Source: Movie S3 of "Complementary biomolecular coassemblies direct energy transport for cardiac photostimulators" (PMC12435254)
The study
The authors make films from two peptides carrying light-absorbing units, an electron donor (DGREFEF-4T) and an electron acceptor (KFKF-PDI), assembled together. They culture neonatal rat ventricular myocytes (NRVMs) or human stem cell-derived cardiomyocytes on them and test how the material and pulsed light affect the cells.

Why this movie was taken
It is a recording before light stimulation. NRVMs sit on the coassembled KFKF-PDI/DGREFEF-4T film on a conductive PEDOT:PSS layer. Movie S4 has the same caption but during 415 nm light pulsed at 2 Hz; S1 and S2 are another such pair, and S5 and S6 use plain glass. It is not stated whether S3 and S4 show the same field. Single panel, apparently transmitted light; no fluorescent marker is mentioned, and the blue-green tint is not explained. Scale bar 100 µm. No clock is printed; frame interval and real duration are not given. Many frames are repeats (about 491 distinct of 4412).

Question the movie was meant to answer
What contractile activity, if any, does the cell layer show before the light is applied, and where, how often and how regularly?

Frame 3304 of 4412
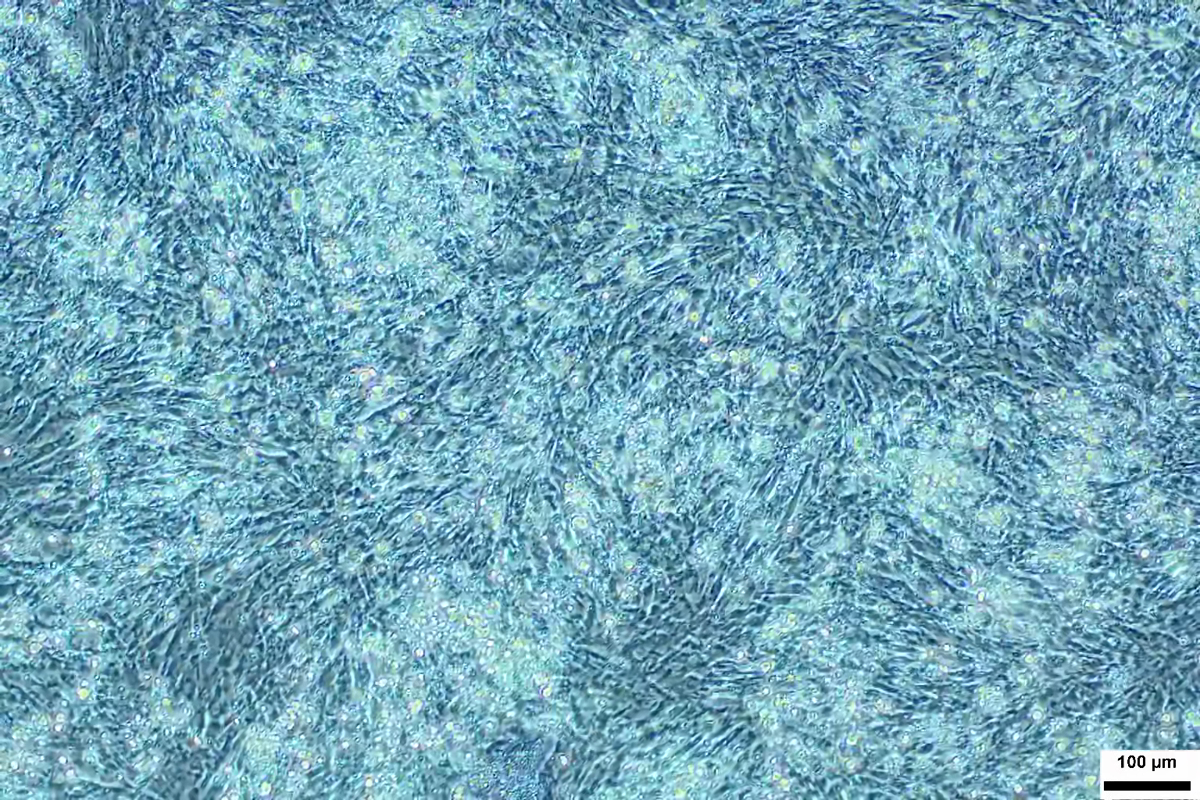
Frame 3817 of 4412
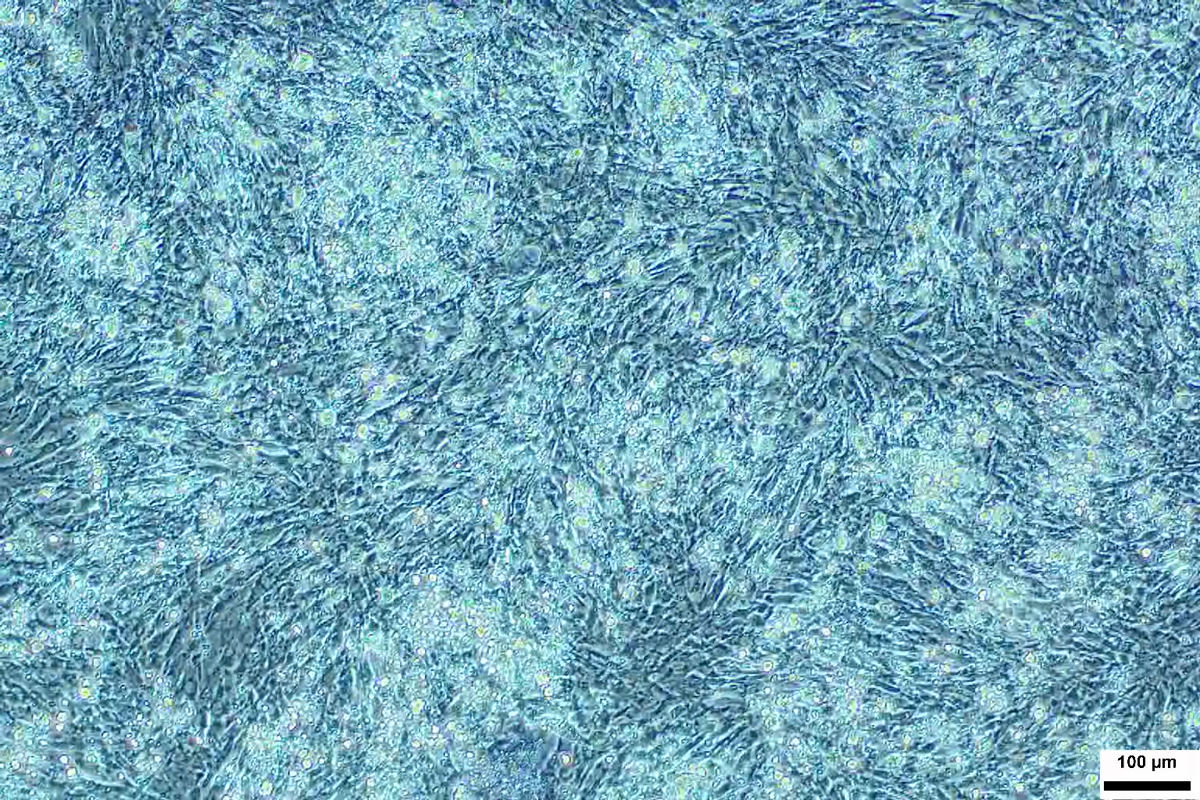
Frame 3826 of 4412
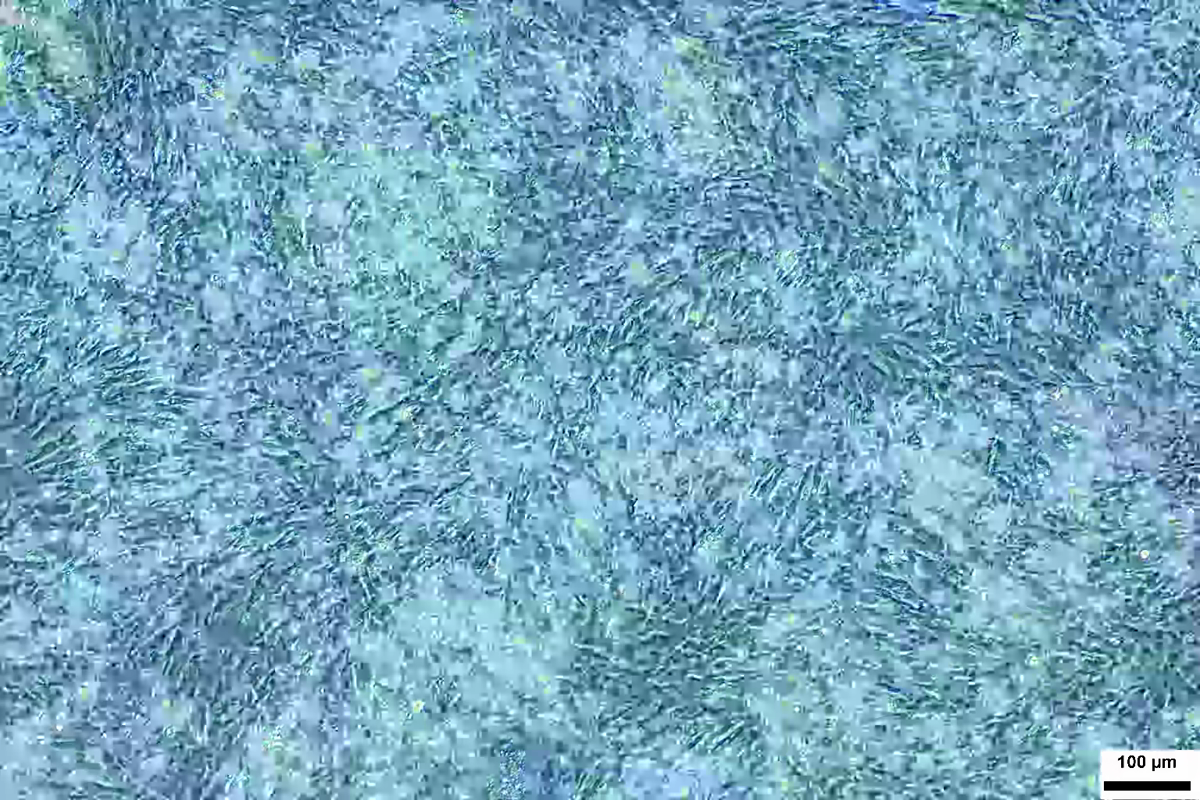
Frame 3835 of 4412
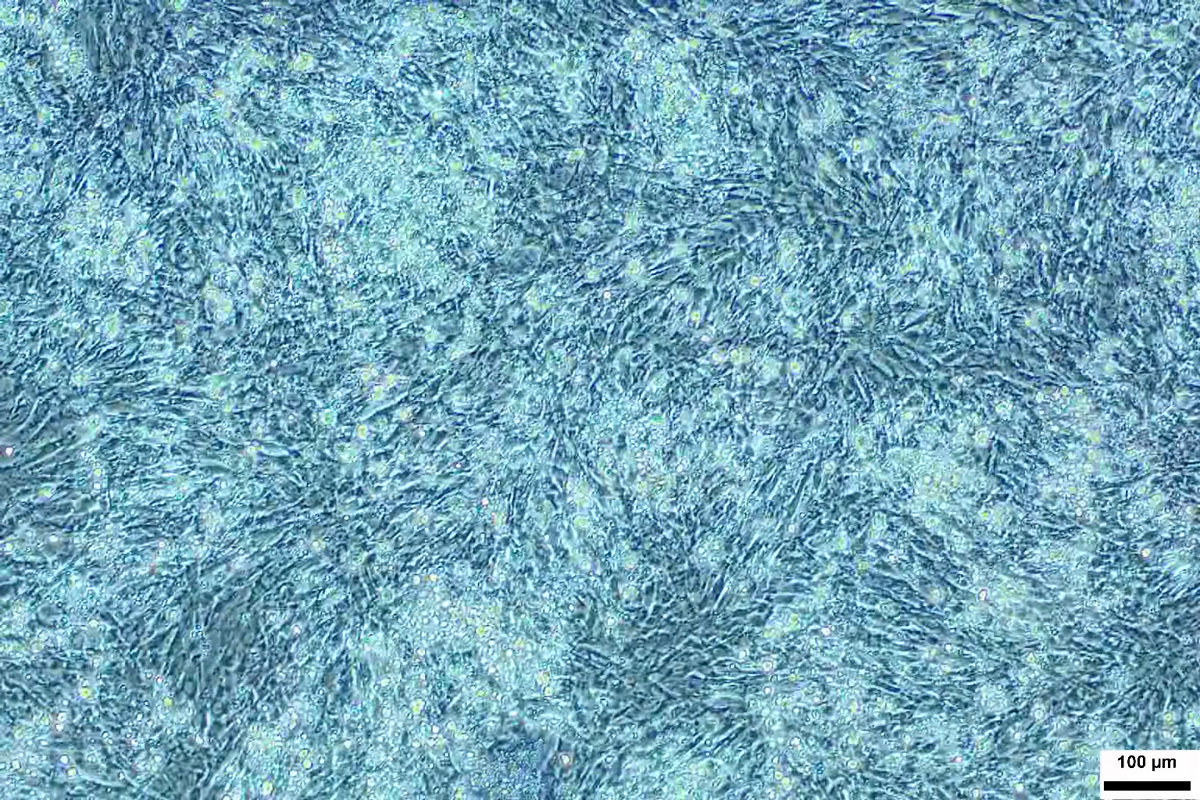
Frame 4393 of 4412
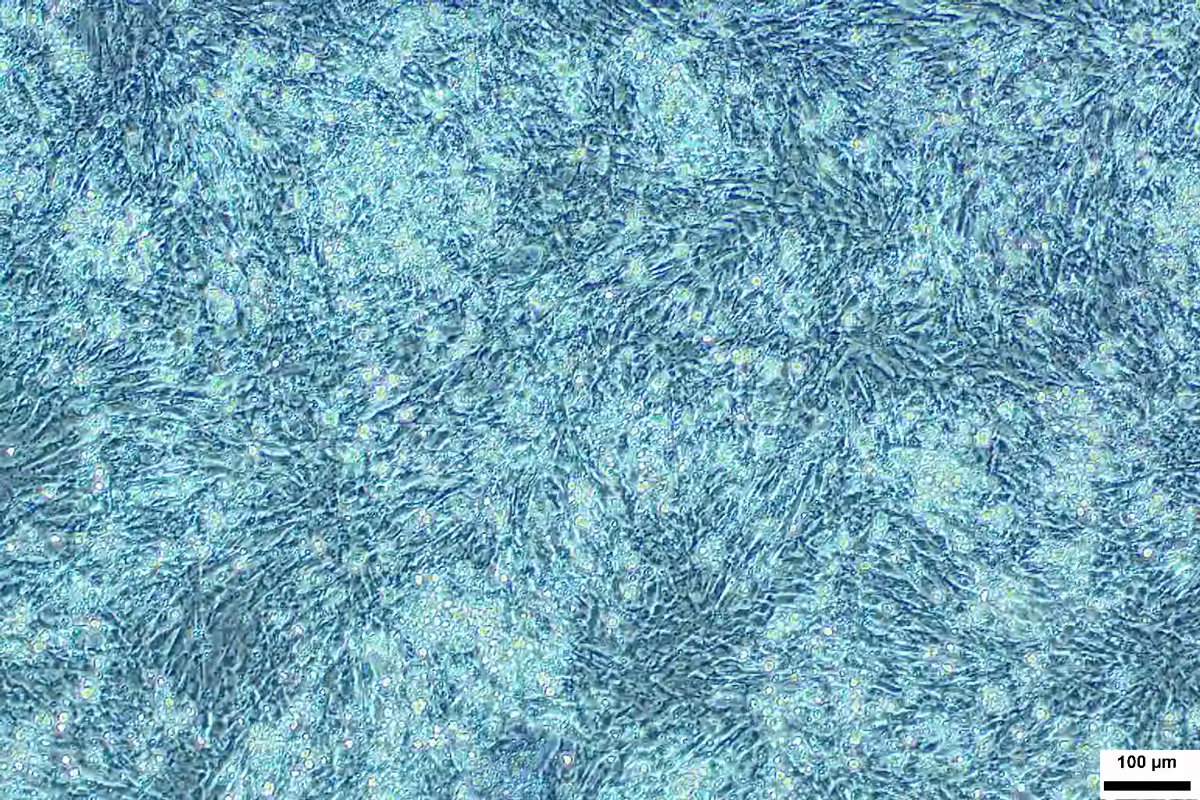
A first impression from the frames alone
Bouts of beating settle into a slow, nearly periodic super-rhythm. Bout onsets from the notes are about 601, 1065, 1665, 1993, 2409, 2849, 3177, 3513, 3825 and 4185. Early onset intervals scatter (about 464, 600, 328, 416 and 440 frames), but the last four are about 328, 336, 312 and 360. If the roughly 68 ms per frame borrowed from Movie S5 applies, this is a period of about 23 s. Individual beats take far less time, so a second, slow process seems to switch the sheet on and off. Bursting is known in cultured heart monolayers. Candidates are slow sodium or calcium loading and unloading in a pacemaking group, or re-entry that repeatedly starts and dies. The settling towards regularity is the part worth a second look, but four intervals are few.

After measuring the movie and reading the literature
Heart-cell sheet beats in bouts about 23 seconds apart
Before light was applied, one sheet of newborn-rat heart cells beat in 11 whole-field bouts separated by rests without visible movement, and the last five bouts came 21 to 24 seconds apart, though four similar intervals are too few to prove that a regular slow rhythm had formed.

What cannot be shown comes first. One field, 11 bouts and four similar late intervals do not establish a regular slow rhythm, and no test here reaches its cause. Across the whole of S3 no single period is significant.

What is seen is clear. This sheet of neonatal rat heart cells alternates between whole-field bouts and rests without visible movement. Decorrelation between images is about 0.004 in rests and 0.02-0.18 at bout peaks, with locally varied displacement rather than a rigid shift. The first reader's onset list missed a brief contraction at frame 81, and its fifth onset was 48 frames late. On S5's clock (borrowed) the intervals are 35.5, 31.7, 41.0, 19.1, 31.7, 30.1, 22.4, 22.9, 21.3 and 24.3 s. The last four cluster (CV 0.055 versus 0.23), with p=0.005, 0.034 or 0.09 depending on the null. Rests tend to shorten (p=0.054); bout length does not.

The movie shows a new picture only every 0.61 s, so steady beating could be strobed into bouts. For S3 a direct fit speaks against this: 0 of 10 segments fit better than the best shuffle. 8 of 11 bouts open with three or more displaced images in a row; 7 of these 8 then thin out. A driver that fires fast and tires would do this, but that is inference.

S4 is the same field (zero shift, correlation 0.97), under light. Its activity envelope recurs at about 23 s, in both halves, beyond shuffled and autoregressive surrogates. Against it: simple S4 onsets are irregular, very steady beating could be strobed into such an envelope, and the same tests fire at other periods in S5 and S2. S2, S5 and S6 show no 23 s cycle; S1 is too short.

The paper calls such cells noncontracting or arrhythmic and states that beat rates do not significantly increase without light. In this field the active share rose from 0.15 in the first minute to 0.36-0.51 afterwards, against 0.66-0.85 in S4. That is a baseline caution, not a refutation: most of the rise was over by minute three.

Pauses and bursts are known in this cell type (PMC4452796); Bub 1998 could not be opened. What remains new is small: one five-minute series. A dark recording of 30 minutes at 30 images per second, then light, would decide.

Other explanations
(1) Strobe: steady beats sampled each 0.61 s. For: some rates with short twitches give 7 or more apparent bouts; 0-51 of 380-726 rates give an S4-like envelope, nearly all with CV of 1% or less. Against, S3: in 0 of 10 bout-plus-rest segments does a fixed rate beat the best shuffle, and in 9 of 10 it is below the shuffle mean. In S4, 3 of 4 segments are above the shuffle mean and 1 of 4 above the maximum, so S4 is not cleared. About 8% for S3, 25% for the S4 envelope.
(2) Chance similarity of four intervals: about 40% (p 0.005-0.09 by null); weakened, not removed, by S4.
(3) Settling after handling (warming, medium, stage). Field drift in rests 0.09-0.19 px/s for the first three, 0.04-0.09 for the last four, but not monotonic (0.009 at 1881-1929; 0.111 and 0.088 next). No temperature record found for this movie. About 40% as contributor to the shortening; it does not by itself make bouts.
(4) Stage vibration or focus jumps: local vectors differ in direction, mean shift small; about 3%.
(5) Codec: the image at 3826 is a poor refresh and inflates 3825-3833 only; the bout runs to 4001.

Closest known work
PMC4452796 (opened by keyword), nearest opened: neonatal rat cardiomyocyte monolayers with pauses over 3 s and 'occasional pauses between bursts of faster beats' on PDMS; cites bursts tied to spiral waves starting and ending. Same: cell type, burst-and-pause beating. Differs: 30 s recordings, other substrates. Left as new: only a five-minute series of 11 bouts with late spacing near 23 s.
PMC21500 (Bub 1998, 'Bursting calcium rotors in cultured cardiac myocyte monolayers'): not openable, title only; may already report comparable burst periods.
PMC10098744 (not opened; abstract opening): beating rate of human stem cell-derived cardiomyocytes rises with temperature; bears on rival 3 only.

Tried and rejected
Global median reference: drift-dominated. First strobe criterion too loose; second showed some rates can mimic bouts; direct fit rejects it for S3, not S4. Even/odd alternation in rests: none consistent (lag-1 -0.31 to 0.29, d2/d1 1.4-1.8). S4 6 s comb (0.167, 0.332, 0.499, 0.666 Hz) as source of the 23 s envelope: removing it leaves 23.3 s. S2, S5, S6 as positives: no 23 s peak; S5's 79 s and S2's 14.8 s results treated as warnings. My earlier wording 'activity was rising before light' is narrowed: active share per minute in S3 is 0.15, 0.36, 0.51, 0.39, 0.45, so it rose only over the first three minutes. My earlier statement that S1 lacks the cycle is withdrawn: it is too short. Failed runs: checks.

